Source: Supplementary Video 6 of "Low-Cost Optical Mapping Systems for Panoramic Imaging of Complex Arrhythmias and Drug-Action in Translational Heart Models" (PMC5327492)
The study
The authors build three low-cost optical mapping systems from industrial CMOS cameras and LEDs, and test them on isolated, Langendorff-perfused pig hearts (and rabbit hearts) loaded with fluorescent dyes.

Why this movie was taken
It is a test of System 3, in which one high-resolution camera and six mirrors view the front (anterior) and back (posterior) of a pig heart at once. The heart is in ventricular fibrillation; blebbistatin (10 µM) reduces contraction. Colour shows normalized fluorescence of a transmembrane voltage dye (probably di-4-ANEPPS, judging by the filter). No colour bar is shown; yellow-white is presumably the high end of the scale and dark red the low end. The two heart images side by side are the two views; no label says which is anterior. Recording was set to 350 frames per second at 468 × 1024 superpixels; playback speed is not stated, and there is no clock or scale bar.

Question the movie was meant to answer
How does the voltage signal vary over space and time on the two heart surfaces during ventricular fibrillation?

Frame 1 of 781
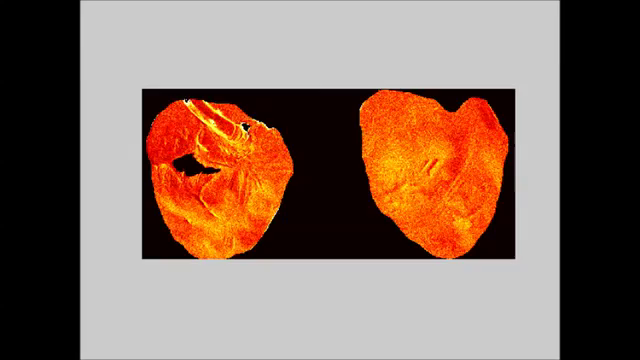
The system is an isolated pig heart, kept alive by perfusion through its coronary arteries and seen from front and back at once. Its ventricular myocytes are coupled by gap junctions. Normally, fast Purkinje conduction triggers sodium-channel upstrokes nearly synchronously across both ventricles; calcium current then sustains a plateau, potassium currents repolarize the cells, and refractoriness stops the wave from turning back. In fibrillation that order is lost: known mechanisms are re-entry and wavebreak, in which waves keep finding recovered tissue. The voltage dye sits in the cell membranes and reports this activity, while blebbistatin blocks myosin so that contraction distorts the signal less. The movie tests how the signal varies across both surfaces.

The ventricles are already electrically uneven. In the view with the tube-like structure at the base (a vessel or cannula), a broad band of high signal crosses the lower ventricular wall beside a low patch near the apex; the other view has diffuse high regions in mid-wall and near the apex. In the companion pacing movie of the same views, each paced beat raises the signal steeply and recovery lowers it more slowly, so high signal here most likely marks depolarized muscle and low signal recovered muscle. One frame cannot show propagation. The sharp lines along the tube, folds and edges are probably residual motion or optical edge effects, not wavefronts.

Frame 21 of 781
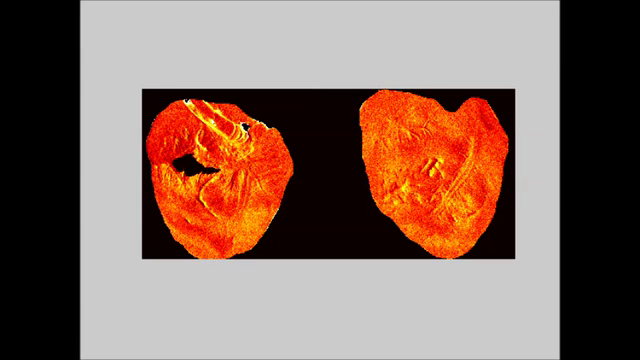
The ventricular muscle has moved on to a different phase of its activity, and unevenly, as expected when fibrillation waves travel through gap-junction-coupled myocytes instead of the whole wall firing together. In the view with the tube, the high band shifts toward the apex and weakens with a low zone behind it. The apical tip turns low, while the neighbouring patch that started low becomes high. In the other view, the mid-wall high region fades as the tissue near the apex rises. These changes build gradually, so they are not flicker. The patch beside the tip is therefore being depolarized while the tip recovers, and the fading band leaves repolarized muscle behind it. No closed circuit or rotor is visible, so re-entry is not shown here.

The fine edges along surface grooves and vessel-like lines sharpen in the second view, probably because blebbistatin leaves some contraction that shifts the wall slightly; they should not be read as wavefronts.

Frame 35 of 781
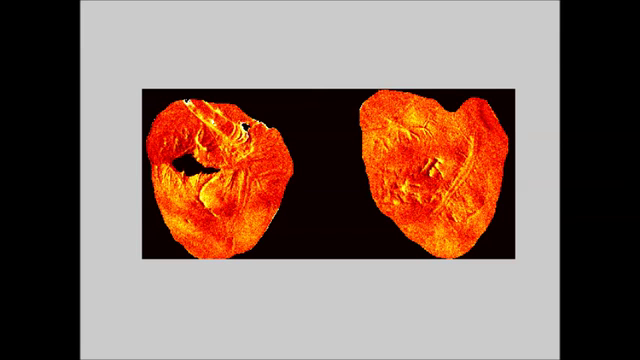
Different parts of the ventricular wall are still rising and falling out of step, as expected if several wavefronts share the muscle. In the view with the tube, the lateral band near the apex keeps fading as the apical tip recovers from its low phase. A new high region builds across the mid-wall, with a low strip between it and the apex. The mid-wall cells therefore begin another phase before the apical activity has cleared, so recovery is staggered.

In the other view, a compact patch near the base strengthens gradually in place while the lower flank falls. I see no band travelling into that patch. One possibility is breakthrough: a wave crossing the thick wall through deeper fibres and surfacing here. A locally delayed surface wave or residual motion could look similar, and surface mapping cannot separate these. The vessel-like ridges sharpen again, which favours some remaining wall motion.

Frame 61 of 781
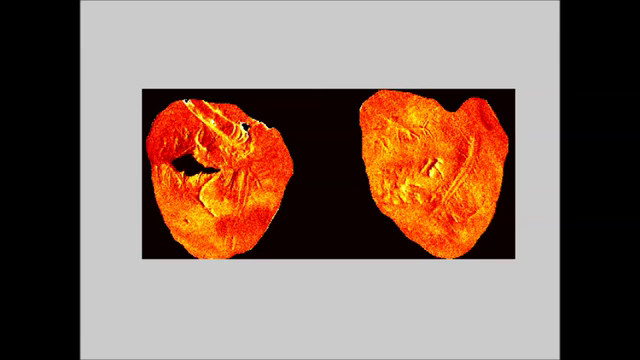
The muscle on both surfaces keeps cycling out of step, and the second view now shows a more directional change. There, high signal extends from the basal flank toward the apex, filling the low mid-wall zone until most of that wall is high, while the apical patch dims. This fits depolarization spreading through coupled myocytes, though sequential activation from deeper layers could look similar.

In the view with the tube, the high patch on one side above the apex fades, then becomes a distinct low area. A high band builds on its basal side and joins the opposite flank, where a low streak has filled in. Depolarized and recovered cells are therefore neighbours across a fairly sharp border. Because the low area has just repolarized while the band beside it has just risen, the border is probably an activation front facing excitable muscle. No rotation around the border is visible.

The basal patch in the second view persists rather than spreading as a clear ring, which weakens my earlier breakthrough suggestion.

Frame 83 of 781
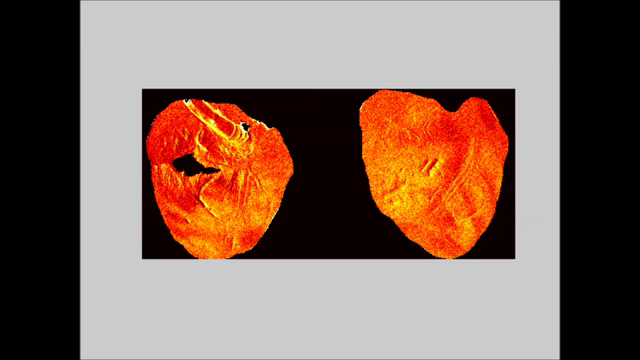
The ventricular muscle is now passing an activation front along its surface, most clearly in the view with the tube. The sharp border above the apex moves apexward as high signal enters the low area from its basal side, leaving only a small low remnant near the apical flank. This movement argues against a fixed line of conduction block and fits gap-junction current depolarizing successive recovered myocytes.

On the opposite flank, the muscle just below the masked gap falls low as it repolarizes, and this low zone extends apexward. The two flanks have therefore nearly exchanged phases, as out-of-step waves would produce, but I see no continuous rotation linking them.

In the second view, the basal patch fades in place and a low zone grows from the basal notch into mid-wall, while the lower flank stays high and tissue near the apex rises again. Many ridges soften there, probably as residual wall motion changes.

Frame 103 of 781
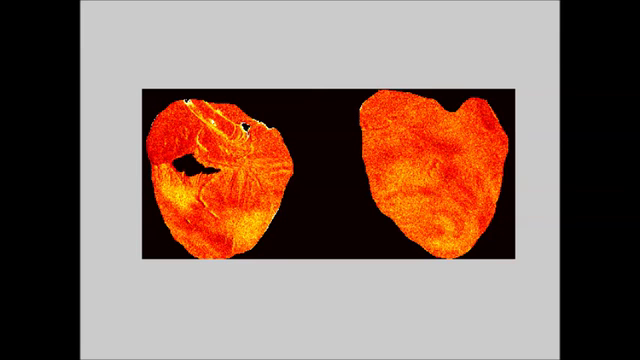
The muscle just below the masked gap has re-entered the high phase soon after its low one, so these myocytes are cycling repeatedly, as fibrillation requires. In the view with the tube, a compact high patch appears there and strengthens while the low zone becomes an oblique strip on its apical side and the apical tip falls low. This order suggests a low phase moving apexward with a high phase behind it, though the new patch grows largely in place, so arrival from deeper fibres is also possible.

On the opposite flank, high signal intensifies and fills the last low remnant. That muscle was high before its low phase, so it has completed roughly one cycle. Both flanks are now high across a lower middle, ending their brief exchange of phase.

In the second view, the basal low zone and the high flank lose contrast, and faint curved bands form near the apex. Such bands could be bending waves, but I see no rotation. The mid-wall ridges nearly vanish there, consistent with residual wall motion.

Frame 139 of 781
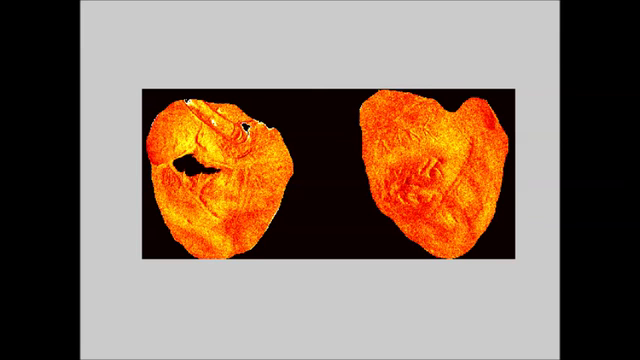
The muscle just below the masked gap has passed its high phase toward the apex, step by step through neighbouring myocytes. In the view with the tube, the high patch lengthens into an oblique band that moves into the previously low apical tip, while the opposite flank fades. This ordered travel favours surface conduction for that patch's later spread over separate arrivals from deeper fibres.

At the base, the lobe beside the tube stays low behind a sharp border while its neighbours rise. High signal then enters from the tube side and spreads outward, leaving only the outer rim low. This could be delayed conduction into a poorly coupled region or, if the lobe is an atrial appendage, separate atrial activity; the view does not identify it.

In the second view, a high area appears below the basal notch and widens toward mid-wall, where the adjacent muscle falls low. Sharp ridges return in that low zone, so residual contraction may contribute to its signal. The faint apical curves do not develop into visible rotation.

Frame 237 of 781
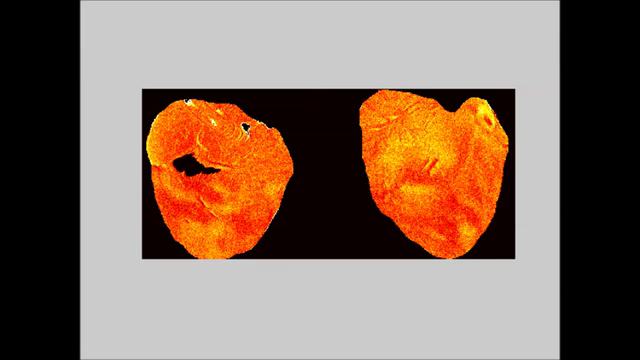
The basal lobe now behaves as a compartment electrically separate from the ventricle. In the view with the tube, it turns uniformly high and stays so while the adjoining ventricular flank goes low, forms a new high patch that travels to the apex, and goes low again. The lobe then recovers from the tube side outward, the order in which it rose, leaving its rim high last. In the second view, both basal corners rise with it: the one across from the notch slightly later, then the lobe beside the notch. One slow cycle shared by the base against faster ventricular ones favours atrial muscle with its own rhythm over my delayed-conduction alternative; in mammalian hearts, fibrous tissue insulates atria from ventricles.

The ventricle also shows a turning sequence. Around the lower mid-wall, between the curved ridge and the opposite flank, the upstroke passes from the gap side to the apical side, the opposite flank, the basal side and back to the gap side: about one full turn. This fits a small re-entrant circuit on the surface, though its steps are uneven and residual motion could contribute. In the second view, a broad low zone moves from base to mid-wall with high signal following, again suggesting propagation away from the base.

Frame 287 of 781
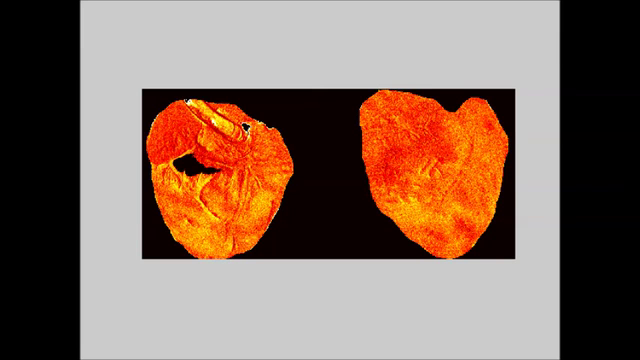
The ventricle repeats an earlier activation route. In the view with the tube, muscle below the masked gap builds a high patch that lengthens into an oblique band and enters the apex after the apex has gone low; the opposite flank also passes from low to high. The same apexward order as before suggests that successive waves find similar paths of recovered, coupled myocytes, so this fibrillation is partly organized here. The turning sequence around the lower mid-wall also continues, from its apical side to the opposite flank and then the basal and gap sides, bringing it to about two turns. That repetition supports short-lived surface re-entry there, although the last part of this turn is nearly simultaneous. In the second view, a mid-wall high region and the low band ahead of it shift apexward, then a broad low zone spreads from the base behind them.

The basal lobe loses its last high rim and stays low through this ventricular cycle, supporting a separate, slower rhythm. Its counterpart beside the notch also fades, somewhat later.

Paired light and dark edges sharpen along the tube and surface grooves, probably because residual contraction moves the wall. The tube itself brightens, a warning that motion or lighting can mimic voltage; the lobe's slow signal may be partly mechanical.

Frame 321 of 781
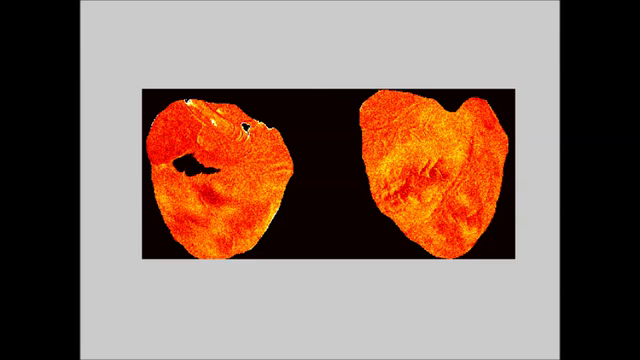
The ventricular wave in the view with the tube loses its broad, ordered form, so the organization I inferred at the last note did not hold through this cycle. As the apex fades from its high phase, a low area forms on the flank below the masked gap. A second low patch then deepens separately in central mid-wall while the first weakens and high signal returns on its basal side, leaving several small islands out of phase. The turning sequence around the lower mid-wall also ends early in this interval. This could be wavebreak, with fronts splitting against unevenly recovered myocytes, though staggered recovery or arrivals from deeper fibres could look the same.

In the second view, high signal starts below the notch and sweeps across the basal wall to the opposite flank, curving around a shrinking low mid-wall zone. That suggests a bending front, but it completes no circuit. Ridges persist there, so motion may contribute.

The basal lobe stays low, still out of step with the ventricle. The edges along the tube and grooves fade together, which supports wall displacement as their cause.

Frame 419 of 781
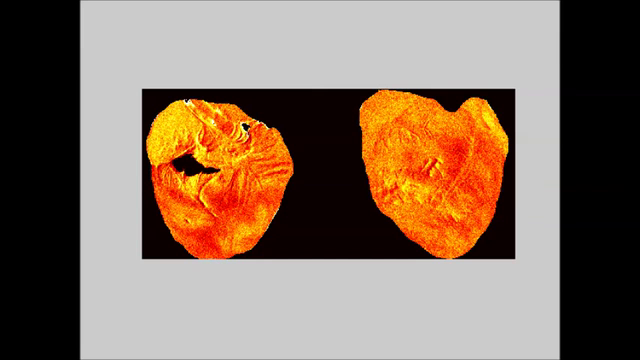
The basal lobe fires a second slow cycle in the same order as its first. In the view with the tube, the base beyond the tube rises first, then high signal crosses the tube-side border to the outer rim and holds across the whole lobe. In the other view, the basal corner across from the notch rises soon after and the lobe beside the notch later still. Repetition of this route strengthens the case for atrial muscle with its own rhythm, insulated from the ventricle; roughly three ventricular cycles separate its two rises. Its steep rise and slower fall have the form of an action potential.

The ventricular flank below the masked gap resumes its apexward route, so the disorder in the last note was temporary. A high patch there is followed by a high apex; then the apex falls low while a new oblique high band forms behind it. A separate mid-wall patch rises and falls, so competing activity persists.

The second view loses its curved pattern without completing a circuit. Creases below the gap sharpen as the lobe rises, perhaps because contraction pulls on the base, so movement may still distort part of its signal.

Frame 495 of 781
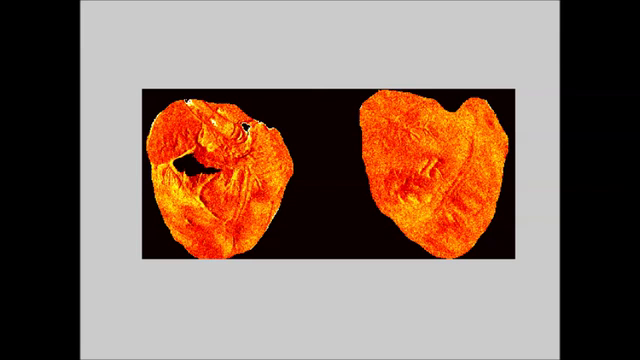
The basal lobe completes its second slow cycle, recovering as before from the tube side outward with its outer rim high longest, then staying low. Its counterpart in the other view again fades later. This repeated order supports an atrial appendage with its own rhythm.

In the view with the tube, the ventricle meanwhile carries another high band into the apex, with a low strip following. A narrow oblique high band then forms on the flank below the gap and broadens as the apex falls low. Successive waves therefore keep using this apexward route. The central mid-wall and opposite flank recover at other times, so the ventricle is still not synchronous. In the second view, low zones shift and fragment across mid-wall without visible rotation.

The creases soften while the lobe recovers, then return around the gap in a different pattern once it is low. Wall displacement passing through its average position would do this, so movement may distort the lobe's recovery, although its uniform, ordered spread points to voltage as the main source.

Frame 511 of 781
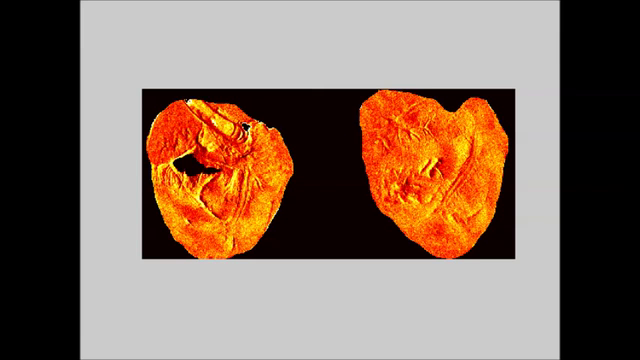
The apex in the view with the tube now enters its high phase by a different route. High signal strengthens across the lower opposite flank and reaches the apical tip, while a low zone persists between the tip and the oblique band below the masked gap, now a strip on that flank as the band fades. The apical myocytes were therefore probably excited from the opposite flank or from deeper fibres, which qualifies my last note: not every wave follows the gap-side route. Competing waves meeting muscle at different stages of recovery would produce this switch. The low patch higher on the opposite flank shrinks but persists, and no circuit closes.

In the second view, tissue near the apex falls low while a high area grows below the notch, so the two surfaces again show mixed phases. Ridges sharpen strongly on the far flank there and the tube brightens, probably from residual wall displacement, so I would not read that ridged muscle as voltage.

The basal lobe stays low throughout, as expected between its slow cycles.

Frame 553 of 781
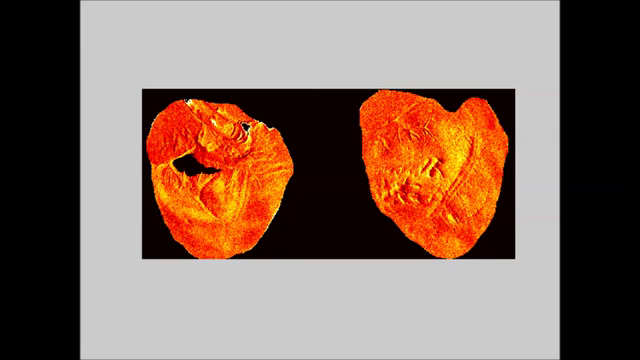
The ventricular muscle in the view with the tube hands its high phase from one region to the next. After the lower opposite flank and apex, the previously low central mid-wall rises strongly while the low strip on the gap-side flank fills in. The opposite flank then falls low, followed by the apex, while an oblique high band persists below the gap and the mid-wall begins to fade. This order could reflect a wave bending back into recovered muscle, a partial turn that re-entry would need. However, I cannot follow one continuous front and no circuit closes, so staggered arrivals from deeper fibres remain possible.

In the second view, high signal below the notch extends along the mid-wall while the basal flank falls low; near the apex, muscle rises, then falls patchily. This again fits spread away from the base.

The basal lobe stays low through this ventricular cycle. The tube dims late as creases shift, so residual movement or lighting still contributes.

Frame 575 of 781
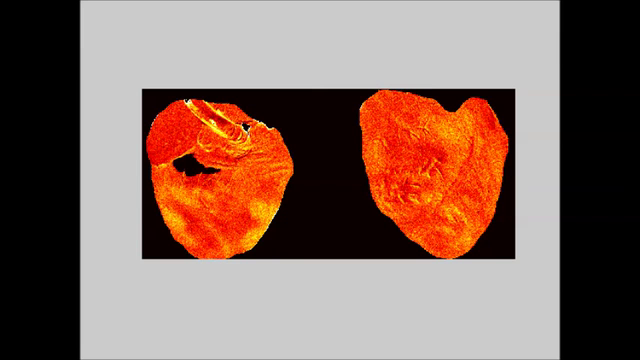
The ventricular muscle on the opposite flank has begun another cycle. In the view with the tube, a high patch appears low on that flank, strengthens largely in place, then lengthens along the margin toward the apex. Meanwhile the oblique band below the gap breaks up and shifts outward and apexward, and the central mid-wall falls low. Both flanks are therefore high across a low middle again, much as they were earlier. The new patch builds without a visible bridge from the band, which weakens my suggestion of a wave bending back. It may have arrived from deeper fibres or around the unseen side of the heart.

In the second view, the high mid-wall region fades and a low patch forms beside it, leaving modest high signal near the apex. No circuit closes.

The basal lobe stays low. The wall creases soften while the tube's edges sharpen, so residual displacement differs between regions, and some apparent loss of mid-wall signal may reflect motion easing.

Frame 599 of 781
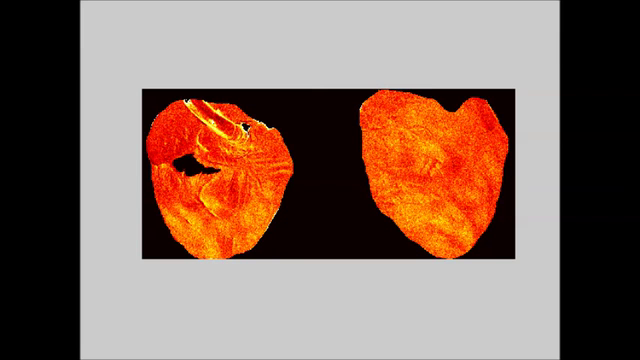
The ventricle sends another wave along the gap-side margin to the apex, beside the independent activity on the opposite flank, but the muscle behind it is excited in a different order. In the view with the tube, the band on the outer margin moves into the apex while a second band grows from the flank to the curved ridge below the masked gap. The low strip between them then fills from its apical end back toward the flank, after the apex itself has risen, until the lower flank and apex are broadly high and muscle nearer the gap starts to fall. The strip is therefore probably excited by current returning from the apical side, a partial turn-back around muscle that recovered late, although deeper arrivals remain possible. The opposite flank's patch fades and spreads rather than driving the apex, and a small low wedge remains at the tip.

In the second view, high signal below the notch advances into a low mid-wall band while muscle near the apex rises, again suggesting spread away from the base. No circuit closes.

The basal lobe stays low. A curved ridge and fan of streaks sharpen in the central wall as ridges elsewhere soften, so residual contraction probably shapes that region's signal.

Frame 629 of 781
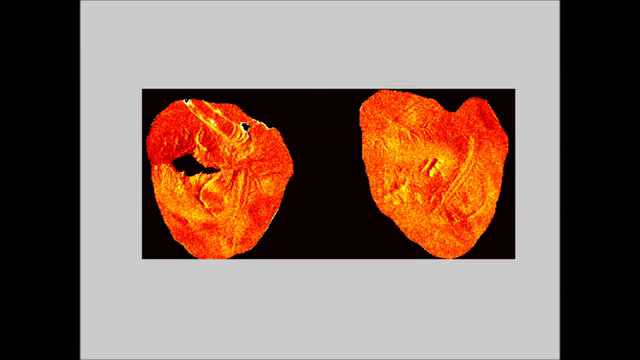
The ventricle goes through another out-of-step recovery, and the gap-side flank is re-excited at about its usual cycle. In the view with the tube, muscle just below the masked gap falls into a sharply bordered low patch while the band on its apical side stays high. The patch then fills largely in place, and the whole flank is high again as the lower flank, apex and opposite mid-flank fall low. The wedge at the tip had filled just before. The refilling follows the neighbouring high band, so it could be a partial turn-back into muscle that had recovered, but arrival from deeper fibres fits equally well, and no circuit closes.

In the second view, the area below the notch falls low while a high band persists across mid-wall, consistent with recovery following the wave away from the base. Paired ridges sharpen markedly there, including a long curved line that is probably a coronary vessel, and the tube brightens again; residual wall displacement therefore contaminates this region's signal.

The basal lobe remains low, still between its slow cycles.

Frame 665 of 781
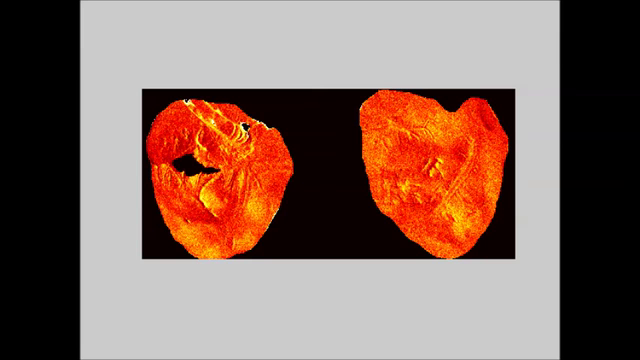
The gap-side flank passes its high phase on to the apex, while two other regions of the ventricle begin new phases separately. In the view with the tube, the flank fades as high signal shifts along its outer margin through the lower flank into the apical tip, leaving a low zone behind it. The muscle that refilled just before therefore also feeds the apexward route.

The opposite flank first deepens its low phase, then turns high quickly and largely in place, together with a central mid-wall patch beside the curved ridge. A low strip separates the two, and neither is visibly bridged to the apical band. Separate arrivals from deeper fibres or the unseen sides are therefore plausible, although the ridge bordering the central patch may add motion signal. No circuit closes.

In the second view, the mid-wall falls low as a patch near the apex rises and signal returns below the notch, again fitting successive waves spreading away from the base. The ridges there soften as residual displacement eases. The basal lobe stays low.

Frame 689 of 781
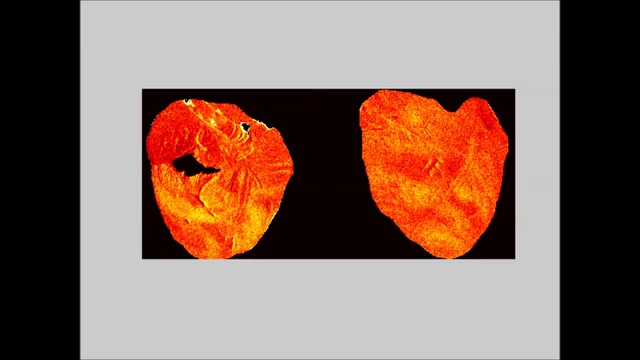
The gap-side flank is re-excited soon after passing its high phase to the apex. In the view with the tube, a faint high band appears near the flank's outer margin, then extends obliquely through the former low strip to the curved ridge as the apex dims. The gradual advance fits gap-junction conduction into recovered myocytes, though because the apex fired just before, current returning from the apical side could also have filled the strip. The band has not reached the apex.

The opposite flank's patch lengthens apexward along the margin, so what began in place now spreads, perhaps from a deeper arrival. A second narrow high streak appears on its basal side across a low strip, suggesting another front or uneven recovery close behind.

In the second view, the apex rises while high and low patches alternate across the lower wall and a low mid-wall zone persists. Several phases therefore share this surface, but no circuit closes. The long curved ridge nearly vanishes, so easing displacement probably explains part of the signal lost beside it.

The basal lobe stays low.

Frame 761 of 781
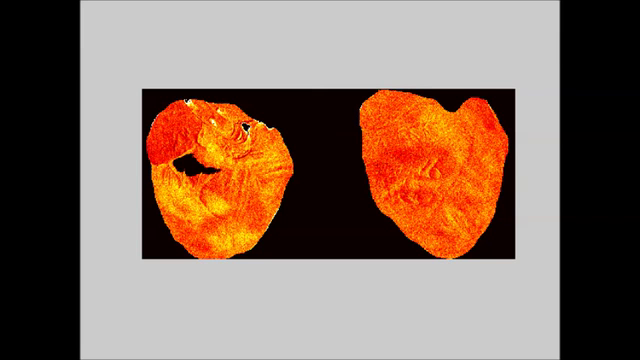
The gap-side flank completes another apexward cycle, and a new one starts behind it. In the view with the tube, the oblique band shifts into the lower flank while low patches open near the gap and in central mid-wall. High signal then appears at the apex and fills the low area on the lower opposite flank, perhaps as the same wave continues around the tip, though deeper arrivals could also fill it. A narrow streak below the gap broadens into the next band, while a separate central patch turns high quickly and in place.

In the second view, high signal moves into mid-wall as the base falls low. A new high area then grows below the notch as mid-wall falls, again fitting spread away from the base. No circuit closes.

Late on, the base beside and beyond the tube rises and forms a sharp border with the lobe, which is still low. The same rise preceded both earlier lobe cycles, so it is probably the start of a third cycle in one shared atrial pathway rather than ventricular activity halted at the border. Ridges nearly vanish, then return altered, so residual displacement contributes.

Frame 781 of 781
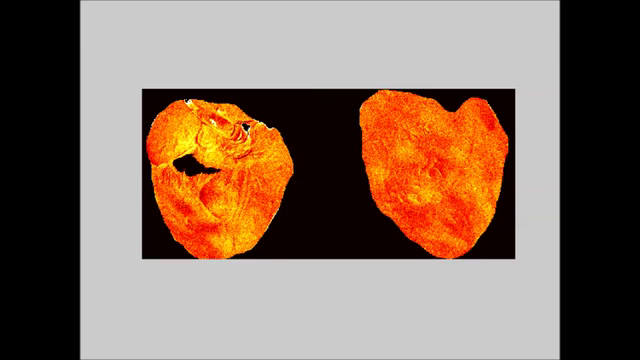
The basal lobe starts a third slow cycle along its familiar route. In the view with the tube, high signal crosses the tube-side border and spreads through the lobe until only the lower outer rim stays low, shortly after the base beside the tube rose. That fixed order supports one atrial pathway running from the base into the lobe. Its counterpart beside the notch is still low, as expected from its earlier lag. This rise comes after a longer wait than the second did, roughly five ventricular cycles instead of three, so the presumed atrial rhythm is slow and irregular, perhaps from a slow pacemaker or occasional retrograde conduction from the ventricle.

The ventricle keeps its own timing. The gap-side band fades and breaks into patches, the central patch falls low beside the curved ridge, and the lower opposite flank stays moderately high. In the second view, mid-wall patches rise while the lower wall falls unevenly. The movie ends with fibrillation continuing and no closed circuit in view at this stage; creases still sharpening beside the lobe mean motion may contribute.

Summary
This isolated pig heart's ventricular myocytes pass depolarization through gap junctions, then need recovery before re-excitation. In fibrillation, several waves share the muscle, so regions cycle out of step. High signal most likely means depolarized: in the companion pacing movie of the same views, each beat rises steeply and falls slowly. There one 250 ms cycle spans about 175 frames; at that rate this whole movie lasts about 1.1 s.

On the surface with the tube, ventricular muscle cycles about every 78 frames (about 9 per second). Waves pass apexward along the gap-side flank (103–139, 167–205, 237–287, 323–357). Around 111–293 the upstroke also circles the lower mid-wall about twice, then this pattern breaks up. Activation enters the apex from the opposite flank at 511. In later cycles the outer margin leads to the apex, and the strip beside it fills last, partly from the apical side (575–599). The second view repeatedly suggests spread away from the base, though less clearly.

The base of both views, probably atrial, cycles more slowly: the lobe rises at about 137, 369 and 777. Fibrillation continues at the end.

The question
The movie answers this well for timing and partly for mechanism. The signal differs across both surfaces, and regions rise and fall at different times: compare frames 1, 103, 419, 599 and 781. Some routes repeat, while other patches appear in place, fragment or fill from other directions (321, 511, 575). The ventricle is therefore neither synchronous nor fully random. Its rate resembles the 9 ± 2 Hz reported for fibrillating rabbit hearts with blebbistatin [PMC7264405].

The movie does not show what sustains fibrillation. The circling lasts only about two turns. Deeper layers are hidden, no ventricular wave is followed from one view to the other, and ridges that sharpen and fade indicate residual motion.

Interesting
First, the base has its own slow, ordered cycle, running from the base beside the tube into the lobe and then to the lobe beside the notch. Its two intervals are unequal, about 232 and 408 frames (0.33 and 0.58 s at the pacing-movie rate). During pacing, the same region is also out of step with the ventricle. This could be atria with a slow pacemaker or occasional retrograde conduction. I am confident of the separate electrical timing, fairly confident that it is atrial, and unsure of its driver. Atrial electrograms, atrial pacing and atrioventricular-node ablation would test this.

Second, the lower mid-wall sequence (111–293) passes from gap side to apical side, opposite flank, basal side and back. It could be a short-lived re-entrant wave, or two waves alternating around slowly recovering muscle. I am moderately confident of the circling, because it repeats over about two cycles, but not that it drives fibrillation. Longer recordings with motion tracking and ratiometric imaging would help.

Third, some ventricular patches rise in place without a visible bridge (575, 665). They could be breakthroughs from deeper fibres or waves from unseen sides; motion could mimic them. My confidence is low. Transmural needle electrodes and full panoramic coverage would separate these explanations.

